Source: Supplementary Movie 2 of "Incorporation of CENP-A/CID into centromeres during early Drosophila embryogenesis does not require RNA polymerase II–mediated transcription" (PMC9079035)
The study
CID is the Drosophila centromere-specific histone H3 variant (CENP-A in humans). The authors inject inhibitors of RNA polymerase II-mediated transcription into very early embryos, which are still syncytial (many nuclei in a common cytoplasm), then film the nuclear cycles (NC) and measure CID at centromeres.

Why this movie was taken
It shows an embryo injected with alpha-amanitin, an RNA polymerase II inhibitor, before completion of NC6 (estimated final concentration 10 µg/ml). A separate movie shows a control injected with buffer only. The embryo expresses CID-EGFP (green, centromeres) and the histone His2Av-mRFP (white, chromatin). Single panel, spinning disc confocal, 100x objective, 25 °C; stacks of 19 sections 0.5 µm apart were taken every 60 s. The movie starts in interphase of NC11. The printed clock (min:sec) runs from 0:00 to 94:00. Scale bar 5 µm.

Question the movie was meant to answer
With the inhibitor present, what happens over time to the nuclei, their divisions and the CID-EGFP signal at centromeres?

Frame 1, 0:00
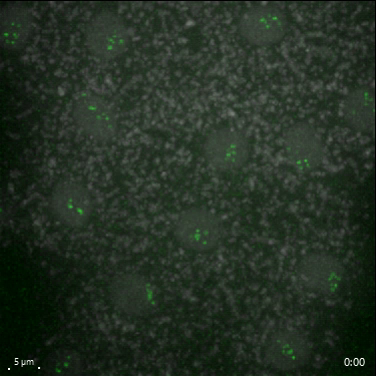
The nuclei of this embryo share one cytoplasm and are in interphase of NC11. Their chromatin is decondensed, so His2Av fills each round nucleus, about 7-8 µm across, with a faint, even haze. In most nuclei the CID foci gather toward one side. This is probably the Rabl arrangement, in which centromeres stay near the pole they were pulled to in the last anaphase. A diploid nucleus has eight chromosomes, and the roughly four to eight resolvable foci suggest that some centromeres are clustered or overlapping. The grainy cytoplasmic signal may be His2Av stored on lipid droplets, as known from other work, or yolk autofluorescence.

Normally, maternal proteins and RNAs drive rapid, nearly synchronous S-M cycles without cytokinesis, until the cycle pauses in NC14 and cells form. Each replication splits the existing CID between sister centromeres, so new CID must be added every cycle, in these embryos around mitotic exit. Transcription at centromeres has been proposed to help that loading. Alpha-amanitin, given before NC6 ended, tests whether division and CID maintenance need RNA polymerase II activity.

So far the nuclei are round, separate and well spaced, and all carry clear CID. The earlier cycles under inhibitor therefore have not visibly stripped their centromeres, though one frame cannot reveal a partial loss.

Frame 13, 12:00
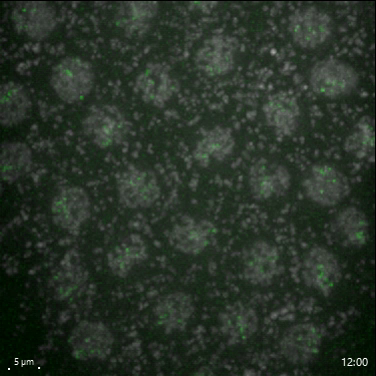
The embryo completes the NC11 division under the inhibitor and, by 12:00, is entering the NC12 mitosis. Chromatin condensed into clumps by 4:00. Sister sets were parting in anaphase by 5:00 and stood well apart by 6:00, with CID leading at one tip of each compact mass, as expected when kinetochore microtubules pull centromeres poleward. The daughters then swelled into round interphase nuclei, about twice as many as before, with CID still on one side at 8:00-10:00, which strengthens the Rabl reading.

Chromatin is now granular as chromosomes condense again, though some nuclei remain smoother and so lag slightly. Anaphase to the next condensation takes roughly seven minutes, against eight or nine in the buffer control. This brisk pace is presumably driven by maternal cyclins and histones, without need for new transcripts.

CID foci look fainter and more scattered now, but they also did at 4:00, before the bright anaphase clusters, and the control dims in the same way before NC12 mitosis. Replicated sisters sharing CID and spreading in depth could explain this; clustering and probably new loading could explain the rebound. Lasting loss is not yet shown.

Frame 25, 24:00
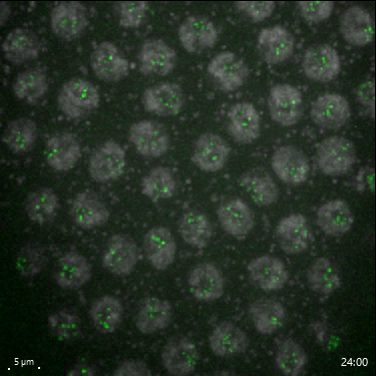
The embryo completes the NC12 mitosis under alpha-amanitin and at 24:00 is in mid-interphase of NC13. Chromosomes congressed by 14:00, and at 16:00 sister sets were moving apart with CID leading at the poleward ends and chromosome arms trailing. Some spindles were further into anaphase than others, so synchrony is close but imperfect. Nuclei re-formed by 17:00-18:00 at nearly twice the density and swelled to about 6 µm.

Chromatin turns from even to patchy at 23:00-24:00, about eight minutes after anaphase, but the nuclei stay round and show no threads, so this is not mitotic entry. In the buffer control, chromatin stays smooth until about 11 minutes after anaphase. The inhibitor may therefore bring partial condensation or heterochromatin forward, though one embryo of each kind cannot show this. In other work, interphases lengthen towards NC13 through the Chk1 checkpoint, which Pol II recruitment helps activate (PMC8228447); whether inhibition shortens NC13 here is still open.

CID dimmed through metaphase, then recovered as compact clusters after anaphase that have since resolved into separate foci. About five minutes after anaphase, focal CID per nucleus is close to the control's. The earlier dimming was therefore cyclic; clustering and probably fresh loading of maternal CID could explain the recovery.

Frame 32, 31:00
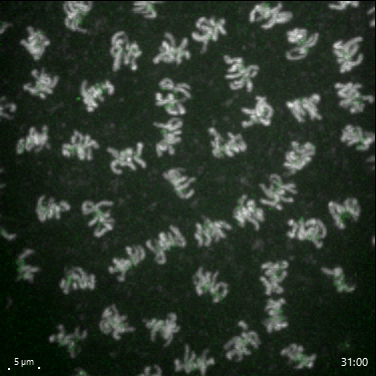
The nuclei of this embryo complete NC13 interphase and enter its mitosis under alpha-amanitin, now reaching prometaphase or early metaphase. They stayed round, with clear CID foci and patchy chromatin, through 26:00. Chromatin turned granular by 28:00 and threadlike by 29:00, with some nuclei slightly ahead. Anaphase to recondensation therefore took about 12 minutes against seven in NC12, so interphase still lengthens with Pol II inhibited. The buffer control also takes about 12 minutes, so any shortening by the inhibitor is at most slight in this comparison.

Condensation was then fast, presumably driven by maternal Cdk1-cyclin B. By 30:00 compact sets had replaced the round nuclei, and by 31:00 individual arms splay outward, many around a rough plate. No daughter sets have separated.

CID has dimmed to faint spots, mostly among the central chromatin where spindles hold centromeres. Earlier mitoses dimmed similarly, and the buffer control's CID fades just as far at NC13 metaphase, so the dimming is part of mitosis rather than a drug effect. Sister splitting or bright overlying His2Av may contribute.

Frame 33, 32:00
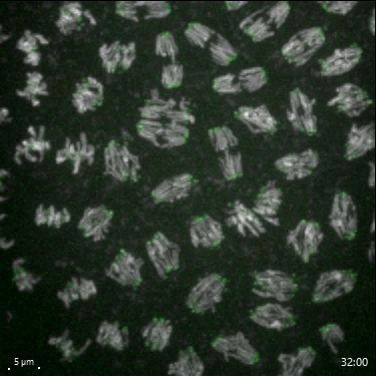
Most nuclei of this embryo have entered anaphase of NC13 within one minute, so sister cohesion can still be released on schedule under alpha-amanitin, presumably by maternal APC/C and separase. Threads to anaphase took about three minutes, as in the buffer control. Chromatids now lie parallel to the spindle, with CID at both poleward ends and arms trailing, so the kinetochores still hold microtubules and pull.

Timing varies across the field: nuclei along one side remain at metaphase, while some farther in already have distinct daughter sets. This probably reflects a mitotic wave of Cdk1 inactivation. A few pairs are still joined by thin chromatin strands, which could be long arms finishing separation or true bridges. Two adjacent plates have become side-by-side anaphases so close that their chromatin nearly touches, risking entanglement.

CID is clearer again, but one minute is probably too short for much loading; clustering at the chromatin edge explains it better. An anaphase rebound is therefore a weak test of CID loss; matched interphases are better.

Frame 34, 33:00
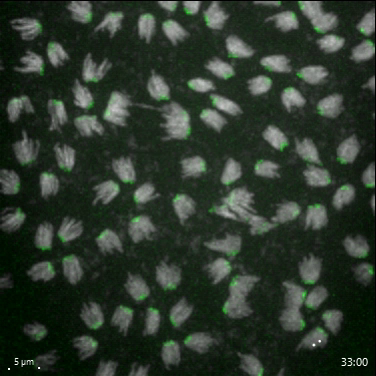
The embryo has carried nearly all NC13 chromosome sets into late anaphase or telophase under alpha-amanitin, and the plates that lagged along one side have separated too. The mitotic wave still shows: lagging sets have splayed arms, while those further along are smoother and rounder, probably starting to decondense. CID is now a bright cap at each poleward tip. Clustering must contribute, and loading at mitotic exit may, but brightness alone cannot separate them.

Most strands between sisters are gone, so they were mainly arms finishing separation. One unusually large figure, perhaps polyploid or two overlapping spindles, has split into two large sets still joined by a thin chromatin bridge, suggesting unresolved or entangled DNA.

Some neighbours are colliding. The two close anaphases have become one tangled mass, and two parallel spindles nearby have left non-sister sets touching at both ends. Weak barriers between spindles could explain this, since disturbed pseudo-cleavage furrows let spindles collide in other work (PMC10153138). The buffer control's field makes this division without such collisions, but a solvent-only embryo has joined nuclei after an earlier one, so the inhibitor is not proven to be the cause. Whether these sets fuse remains to be seen.

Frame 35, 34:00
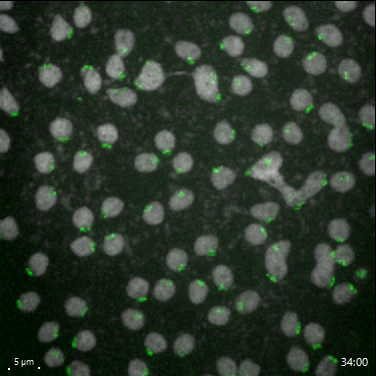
The embryo finishes NC13 mitosis: within one minute nearly all daughter sets have changed from splayed arms to smooth, rounded nuclei. Loss of condensin-mediated compaction after Cdk1 inactivation and envelope reassembly probably drive this, though neither is labelled. CID remains a bright cap on the poleward side, often jutting beyond the main His2Av mass. The caps point in different directions, so this is probably real centromere tethering near the old spindle pole. Loading is still unproven.

The collisions are not being undone. The tangled mass has become one continuous, branched body, and touching non-sister pairs elsewhere have smoothed into bean- or dumbbell-shaped nuclei. Some still carry CID at separate ends, marking two origins. Shared envelopes probably now enclose them, although overlap in depth could mimic fusion. The large daughters remain linked by a thin, curved chromatin thread, favouring unresolved DNA over slow arms. These nuclei would enter NC14 with extra or entangled genomes, while most neighbours separated cleanly.

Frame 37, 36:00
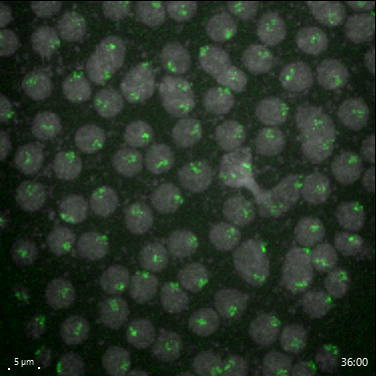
The embryo enters NC14 interphase under alpha-amanitin. In two minutes its nuclei swell from about 4 to 5 µm and round up, while His2Av dims as chromatin decondenses and spreads through roughly twice the volume, presumably driven by nuclear import through reassembled envelopes. CID caps have resolved into several foci that remain bright and one-sided, so the Rabl arrangement persists and no CID loss is evident. Fainter His2Av makes them stand out more, so loading remains unproven.

The collided nuclei now behave as shared bodies: several have rounded into large ovals with a CID cluster at each end, supporting fusion over mere overlap. The two large daughters each carry two CID clusters, favouring neighbouring spindles over one polyploid spindle. Their chromatin thread shortened as they drew together and is no longer visible, so it was probably reabsorbed or broke. The tangled mass keeps a denser lobe and neck, while its other lobe swells almost normally: probably uneven decondensation or DNA content.

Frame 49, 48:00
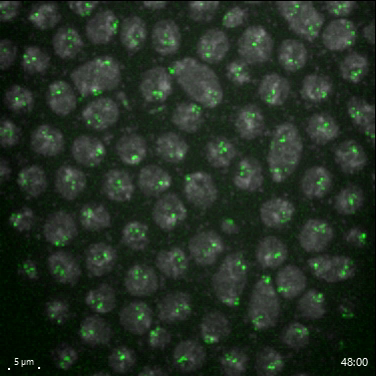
The embryo stays in NC14 interphase under alpha-amanitin while removing its most damaged nuclei from the surface layer. By 40:00 the tangled mass has lost its visible neck; both lobes then shrink and fade to CID specks by 46:00-48:00. The two large daughters that had been joined by the chromatin thread shrink in step from about 39:00 and dwindle to slivers with CID, although their bridge had disappeared. One ordinary-looking neighbour also shrinks to a CID remnant by 48:00. This looks like nuclear fallout: in other work, Chk2 inactivates centrosomes of damaged nuclei, which sink into the yolk. CID outlasting His2Av fits sinking below the imaged depth, because Rabl centromeres face the surface, but DNA breakdown is not excluded. Several large, double-clustered ovals remain, so fusion alone does not force removal, whereas a bridge or tangle seems to.

Surviving nuclei turn from even to patchy from about 44:00, often with denser His2Av near CID. The buffer control does the same at the same age, which favours heterochromatin forming around centromeres over early condensation. CID is now sharper, compact foci, and 15 minutes after anaphase its focal signal per visible nucleus is about equal to the control's, though the two displays may be scaled differently.

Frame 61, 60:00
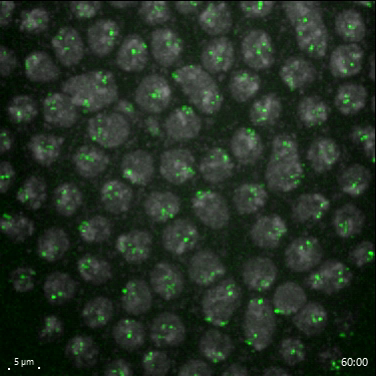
The embryo holds its NC14 interphase under alpha-amanitin: about 27 minutes after anaphase no nucleus has condensed its chromosomes, whereas in NC13 they recondensed after about 12. The lengthening so far does not visibly require new Pol II transcripts, if inhibition is complete; maternal factors, such as loss of the Cdk1 activator Twine (Cdc25) or histone titration slowing replication, could sustain it. In other work, blocking transcription with alpha-amanitin permits an extra division (PMC8228447), so this pause may not last. Patchy His2Av has persisted since 44:00 without becoming threads, as expected of heterochromatin.

Most nuclei swell only slightly, to about 5 µm, while those of the buffer control narrow at this age and build denser chromatin clumps. CID stays one-sided but remains as two or three separate foci per nucleus; in the control it gathers into one or two brighter ones. Total focal CID per nucleus is similar, so this looks like looser clustering of centromeres rather than loss. The fused ovals keep a CID cluster at each end, and one becomes waisted, probably by reshaping rather than division. One small CID-bearing remnant disappears by about 54:00, while others linger, so removal continues slowly.

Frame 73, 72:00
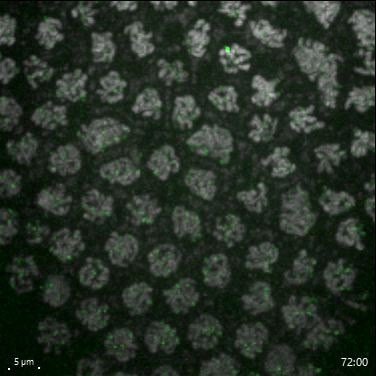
The embryo ends its NC14 pause under alpha-amanitin and enters an extra, nearly synchronous mitosis, which the buffer control never makes. The pause was therefore only a lengthening: chromosomes condense about 37 minutes after anaphase. In other work, normal nuclei stop here because new zygotic products help remove Cdc25/Twine and keep Cdk1 off, Tribbles contributing among others (PMC7162543), and alpha-amanitin permits an additional synchronous division (PMC8228447). Blocking transcription probably lets maternal Cdk1 build up again.

From about 64:00 the one-sided CID clusters loosen into smaller, scattered foci, and by 68:00 the patchy His2Av has evened out. Chromatin is granular by 69:00, threadlike by 71:00 (the 70:00 image repeats 69:00) and thick by 72:00. Centromere unclustering before condensation fits replication finishing and condensin activity. A wave crosses the field, from splayed chromosomes on one side to rounder prophase-like sets on the other. The fused nuclei condense with their neighbours as oversized masses, so they remain responsive to Cdk1.

Focal CID is now about a tenth of its level at 60:00. It fell at least as far in NC13 mitosis, in the control too, so this does not show loss.

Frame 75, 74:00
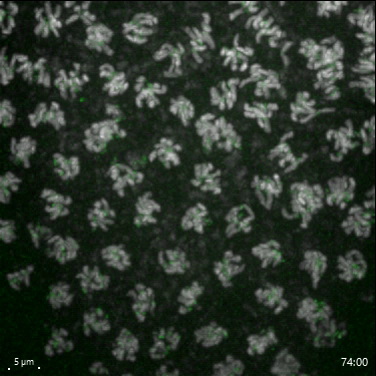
The embryo drives its extra mitosis from prophase into prometaphase or a loose metaphase under alpha-amanitin. In two minutes the rounder sets that lagged in the wave compact into separate thick rods, presumably through envelope breakdown and Cdk1-activated condensin, neither of which is labelled. In the leading region, several sets have long, roughly parallel arms. With no distinct daughter sets or poleward CID caps, these are most likely unseparated chromosomes lying side by side rather than anaphase.

Alignment looks poor: many sets are splayed rather than plate-like, one rod lies apart from its neighbours and another set has a long protruding arm. Weak kinetochore attachment, DNA damage or simply unfinished congression could explain this. In NC13, anaphase came about three minutes after clear threads appeared; here about three have passed, so the absence of separation is only just becoming a delay.

The oversized masses resolve into many more rods than neighbouring sets, strengthening the case for fused genomes. CID remains barely detectable, as at other metaphases.

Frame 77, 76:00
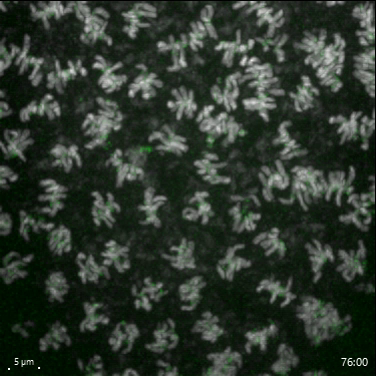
The embryo moves its extra mitosis from loose prometaphase toward metaphase under alpha-amanitin. Many chromosome sets now form elongated plates with arms splaying to both sides, presumably as kinetochore microtubules hold centromeres midspindle while polar forces push arms outward. The long protruding arm has been drawn into its set, so some poor alignment was unfinished congression. About five minutes after clear threads, no daughter sets have separated, against about three in NC13. Slow attachment keeping the spindle checkpoint active is a likely cause, though the 75:00 image repeats 74:00, blurring exact timing.

Errors remain. One formerly ring-shaped set leaves chromatin lying off its plate, and three neighbouring sets now touch side by side, so spindles may share chromosomes. The oversized masses stay broad and crowded.

CID is faint within the plates yet distinct beside a diffuse chromatin remnant, probably an eliminated nucleus that did not condense. CID there remains detectable, but masking by dense His2Av could still explain the contrast.

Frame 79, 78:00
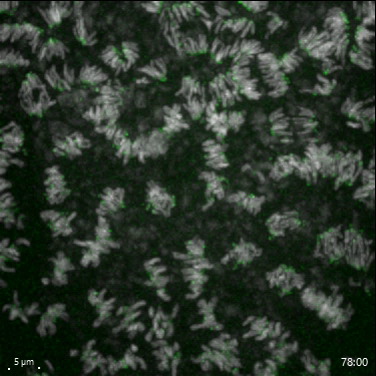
The embryo begins anaphase of its extra mitosis under alpha-amanitin. At 77:00 most sets were still metaphase plates; a minute later sister sets are parting in the region that led condensation, while the lagging region mostly remains at metaphase. This order fits a wave of Cdk1 inactivation and APC/C activation. Clear threads to anaphase took about seven minutes against three in NC13, so the spindle checkpoint probably delayed cohesin cleavage but was eventually satisfied or bypassed.

CID reappears as small spots along poleward chromatin edges with arms trailing, so enough remains for kinetochores to pull. Their re-exposure from dense His2Av supports masking as one cause of the dimming, without excluding partial loss.

Crowding worsens: neighbouring plates merge into long bands, probably because furrow barriers are weak or spindles too close. The uncondensed remnant has become a smooth, rounded mass caught between two of these bands. Some sisters remain linked by stretched arms, and a curved chromatin piece stays off any plate, risking missegregation. One oversized mass has congressed into a broad plate, showing that fused genomes can still align.

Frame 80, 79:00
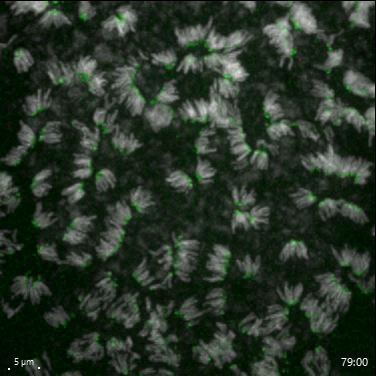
The embryo carries its extra mitosis through anaphase: within a minute nearly every plate has released sister cohesion, including most that lagged. The wave persists, because the leading sets are well apart with trailing arms bundled like a comb, while late sets still lie close beside their sisters. Once started, anaphase is fast, so the delay lay mainly before cohesin cleavage, in attachment or checkpoint signalling.

CID now lines the poleward edges as continuous rows or tight spots, so most chromosomes retain working kinetochores. Clustering and escape from dense His2Av explain the rebound better than one minute of loading; partial loss needs a matched interphase.

Spacing is failing. Merged plates part as long bands, and non-sister sets meet with their CID edges facing each other, some three around one point, suggesting crowded or shared spindle poles. Such neighbours could re-form as joint nuclei. One smooth, rounded mass without trailing arms lies among them; it is probably the remnant that never condensed, so it has no chromatids to separate.

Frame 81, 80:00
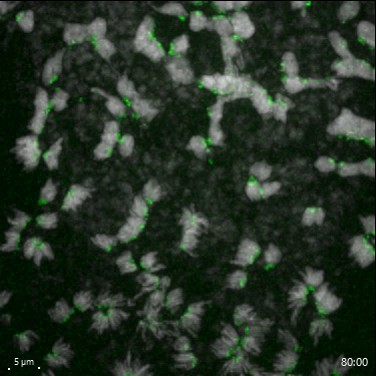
The embryo exits its extra mitosis in a wave, sealing in spacing errors as it goes. Within a minute, sets in the leading region contract from comb-like arms into smooth telophase masses, while lagging sets remain splayed in anaphase. This is as fast as in NC13, so falling Cdk1 activity and chromatin remodelling still work under alpha-amanitin.

Spindle elongation has probably pushed non-sister sets together, leaving chromatin-poor clearings where midzones should lie. Lagging sets form rosettes with CID facing one centre, strengthening the case for crowded or shared poles. In the leading region, several touching sets have become one long, branched body with CID at many separate edges, probably the start of multi-genome nuclei, although overlap in depth may contribute. Tapered tails and thin strands suggest stretched or unresolved DNA.

CID still marks most poleward edges, without proving loading. The uncondensed mass can no longer be told apart from the smooth telophase sets, so its fate is unknown.

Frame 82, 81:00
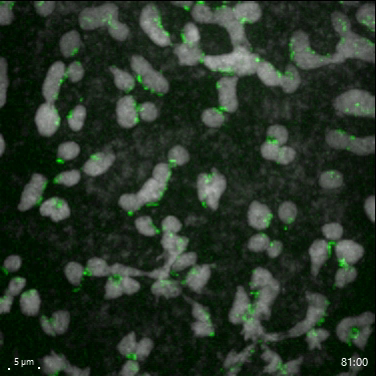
The embryo brings the rest of its extra mitosis to an end: leading nuclei swell and dim as chromatin decondenses, and most lagging combs have rounded within a minute. Envelope reassembly probably drives this. A few jagged sets still trail the wave.

Nuclei around shared poles stay grouped, with CID facing a common centre; one rosette has become a ring-like mass around its CID. Many touching sets smooth into rods or lobed bodies with several CID clusters, supporting multi-genome nuclei. Yet one arm of the large branched body now shows a gap at its base, so part of it was contact or overlap, not fusion. Long chromatin tails link several lagging groups, favouring entangled or unresolved DNA.

Nuclei also shift together by several micrometres, probably by cortical or yolk flow, which could stretch such links. In the most decondensed nuclei, the CID rows resolve into separate foci, so centromeres retain CID, although its amount per centromere remains unknown.

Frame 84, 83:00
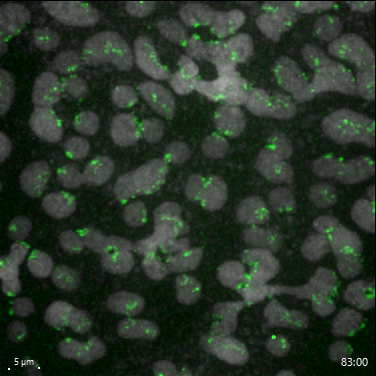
The embryo re-enters interphase under alpha-amanitin, completing an extra cycle but with many misassembled nuclei. Over two minutes small single nuclei swell from about 3.4 to 3.9 µm and His2Av dims, presumably through nuclear import and decondensation. The last jagged sets have smoothed, so exit is nearly field-wide.

Joint nuclei are consolidating: two lobes of a trio merge into one bean with separate CID clusters, and several rods become large ovals. Ring-like nuclei still surround a chromatin-poor centre lined by CID, probably an old spindle pole they re-formed around. The large branched body persists, denser at its junction, where chromatin may be entangled or overlapping.

Not every tail meant lasting entanglement: one nucleus lost its thread and rounded up, while another pair keeps a stout bridge.

Nuclei also converge by up to about 4 µm from opposite sides, possibly the cortical return flow known after syncytial mitoses, which adds to crowding. CID resolves into bright, one-sided foci or rows in most nuclei. Relative to His2Av, focal CID is close to its level at the same age in NC14, so gross loss is not evident; smaller losses need quantification.

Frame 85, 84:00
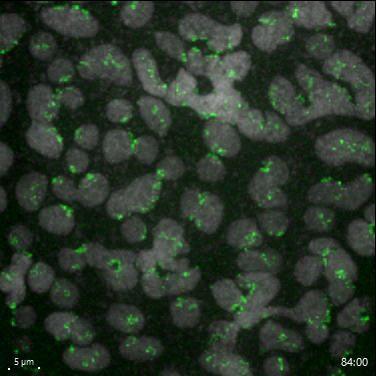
The embryo stays in early interphase after its extra division, and its joint nuclei keep smoothing as they expand. Waisted two-lobed nuclei become fuller ovals within a minute while their CID clusters remain apart, so chromatin from different origins probably shares an envelope without its centromeres mixing. The ring-like nuclei still surround their CID-lined centres. The large branched body remains densest at its junction, and a neighbouring rod now touches it, though contact is not yet fusion. The stout bridge has shortened slightly but not resolved.

The convergence of the last minutes has ended: almost the whole nuclear layer now shifts in the same direction by about 2-4 µm, faster on one side, as bulk cortical or yolk flow with shear would do.

A few small nuclei at the downstream edge dim markedly while still showing CID. They may be sinking, as in nuclear fallout, or may simply be carried below the imaged depth by flow over the curved surface. Elsewhere CID is little changed, with no obvious loss or gain.

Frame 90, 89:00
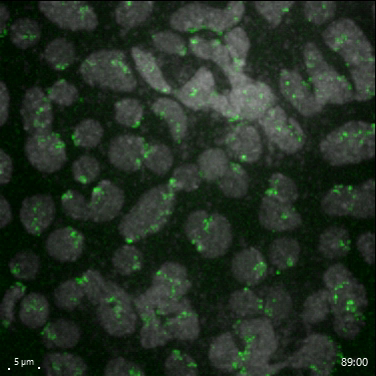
The embryo stays in interphase as its nuclear layer stretches, testing which joint nuclei are truly fused. Nuclei at the downstream end move 4-7 µm, those in the middle 1-4 µm, and those at the opposite edge stand still or drift back by up to 3 µm, probably through cortical or yolk flow. Neighbours pull apart: a broad nucleus beside the large branched body becomes two-lobed by 88:00 and two separate nuclei by 89:00, and a faint oval resolves into two with CID facing each other. A dark boundary now also divides one arm from the branched body. My earlier notes therefore overcounted fusion, since contact or overlap explains some cases.

Others hold together. One two-lobed nucleus rounds into a single large body, the ring-like nuclei close their central gaps, the stout bridge persists, and the branched body's core stays dense.

Small nuclei swell slightly, to about 5 µm, presumably by continued import. CID foci remain clear and mostly one-sided, but total focal CID falls by about a third from 84:00 to 89:00 while His2Av falls by roughly a tenth. NC13 showed a similar drop at this age, whereas NC14 held steady, so replication and unclustering could explain it; sinking or partial loss is not excluded. No chromosomes are recondensing.

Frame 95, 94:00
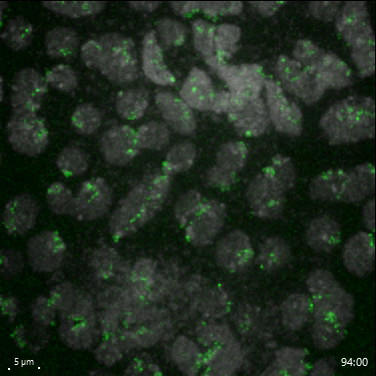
The embryo ends the movie in interphase, with one cluster of misassembled nuclei losing its organisation. From 91:00 the lobed nuclei there blur and spread, and by 94:00 grainy His2Av covers more than 20 µm without clear borders, still dotted with CID. No chromosomes condense, so this is not mitosis; envelope failure or fusion of damaged nuclei is likely, though sinking and overlap could also blur them.

Other nuclei persist. Their His2Av becomes speckled around 12-15 minutes after anaphase, much as it did in NC14, probably as heterochromatin forms again. The branched body's core remains, while a neighbour presses against it. A lobed pair shows a dividing boundary at 93:00 but looks continuous a minute later, so contact still mimics fusion.

Clear CID foci persist, and total focal CID has stayed roughly level since 89:00 after its earlier fall, so centromeres are not grossly stripped. Per His2Av signal it is about a third below NC14 at the same age, which unclustering, sinking or weaker maintenance could cause. The buffer control by now has passed NC14 without another division and is gastrulating with orderly nuclei, which links the extra cycle and its misassembled nuclei to the inhibitor, within the limit of one embryo each.

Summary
In this syncytial embryo, maternal products run repeated cycles of replication and mitosis in one cytoplasm. Each replication divides existing CID between sister centromeres, so new CID must be loaded every cycle. Under alpha-amanitin the nuclei divided four times, with anaphases near 5:00, 16:00, 32:00-33:00 and 78:00-79:00. The gap from anaphase to visible recondensation lengthened from about 7 to 12 to 37 minutes. The buffer control ran its first three divisions at almost the same pace (anaphases near 5:00-6:00, 17:00 and 34:00) and then stayed in NC14.

NC13 mitosis separated most sets cleanly, but some neighbours collided. In NC14 the embryo removed the tangled nucleus and the two large daughters that had shared a chromatin bridge, while most fused ovals stayed. From 69:00-71:00 the nuclei entered an extra mitosis, probably because zygotic products that normally silence maternal Cdk1 activation were missing. Alignment was slow, and sets crowded around apparently shared poles. Large and branched nuclei then formed, and one cluster had lost its borders by 94:00.

CID dimmed in each metaphase, in the control too, and returned as poleward caps in anaphase, through clustering and escape from dense His2Av, with loading possibly contributing.

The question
Largely answered, within one embryo per treatment. Nuclei kept dividing under the inhibitor, paused in NC14, then made an extra division (72:00-81:00) that left many misassembled nuclei (80:00, 94:00). Embryos given buffer or solvent make no such division, while the embryo given triptolide, a second transcription inhibitor, does, with similar rosettes and joint nuclei. This, and the extra division reported for alpha-amanitin in other work (PMC8228447), point to blocked transcription as the cause of the extra cycle, though inhibition is not measured here.

CID foci stayed clear in every interphase. Without loading, the cycles filmed would leave roughly one-sixteenth of the CID per centromere. Instead, focal CID per nucleus was about equal to the buffer control's in NC13 (near 21:00) and NC14 (48:00 and 60:00), so substantial loading continued without new Pol II transcription. After the extra division, focal CID first matched early NC14 relative to His2Av (83:00), then fell by about a third by 89:00; depth, unclustering or partial loss could explain this. Display scaling limits all these comparisons, so a modest reduction needs raw, matched measurements.

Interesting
1. In the extra mitosis, threads to anaphase took about seven minutes, against three in NC13 here and in the control. Poor attachment may have kept the spindle checkpoint active. The delay is clear (repeated frames blur timing by a minute), the cause uncertain. Test: film tubulin and Mad2, and inject mad2 mutants.

2. Non-sister sets formed rosettes with CID facing one centre (79:00-83:00), some becoming ring-like nuclei. Spindles may share or crowd poles because cortical barriers failed, perhaps for lack of zygotic furrow products; disturbed furrows let spindles collide in other work (PMC10153138). The arrangement is clear; shared poles are probable. Test: label centrosomes and actin, with an envelope marker to separate true fusion from contact, which misled several of my readings.

3. In NC14 the tangled nucleus and both bridged daughters vanished, while most double-clustered ovals stayed and later condensed. Removal may respond to DNA damage rather than genome number. I am fairly sure of the pattern, but few nuclei were involved and one ordinary-looking neighbour went too. Test: deeper imaging, a damage marker and chk2 mutants.

4. In NC14 interphase, centromeres stayed as two or three foci per nucleus, while in the control they gathered into one or two brighter ones beside denser chromatin. Transcription may support centromere and heterochromatin clustering. The difference is measured, its cause is a guess. Test: a heterochromatin marker with and without inhibitor.

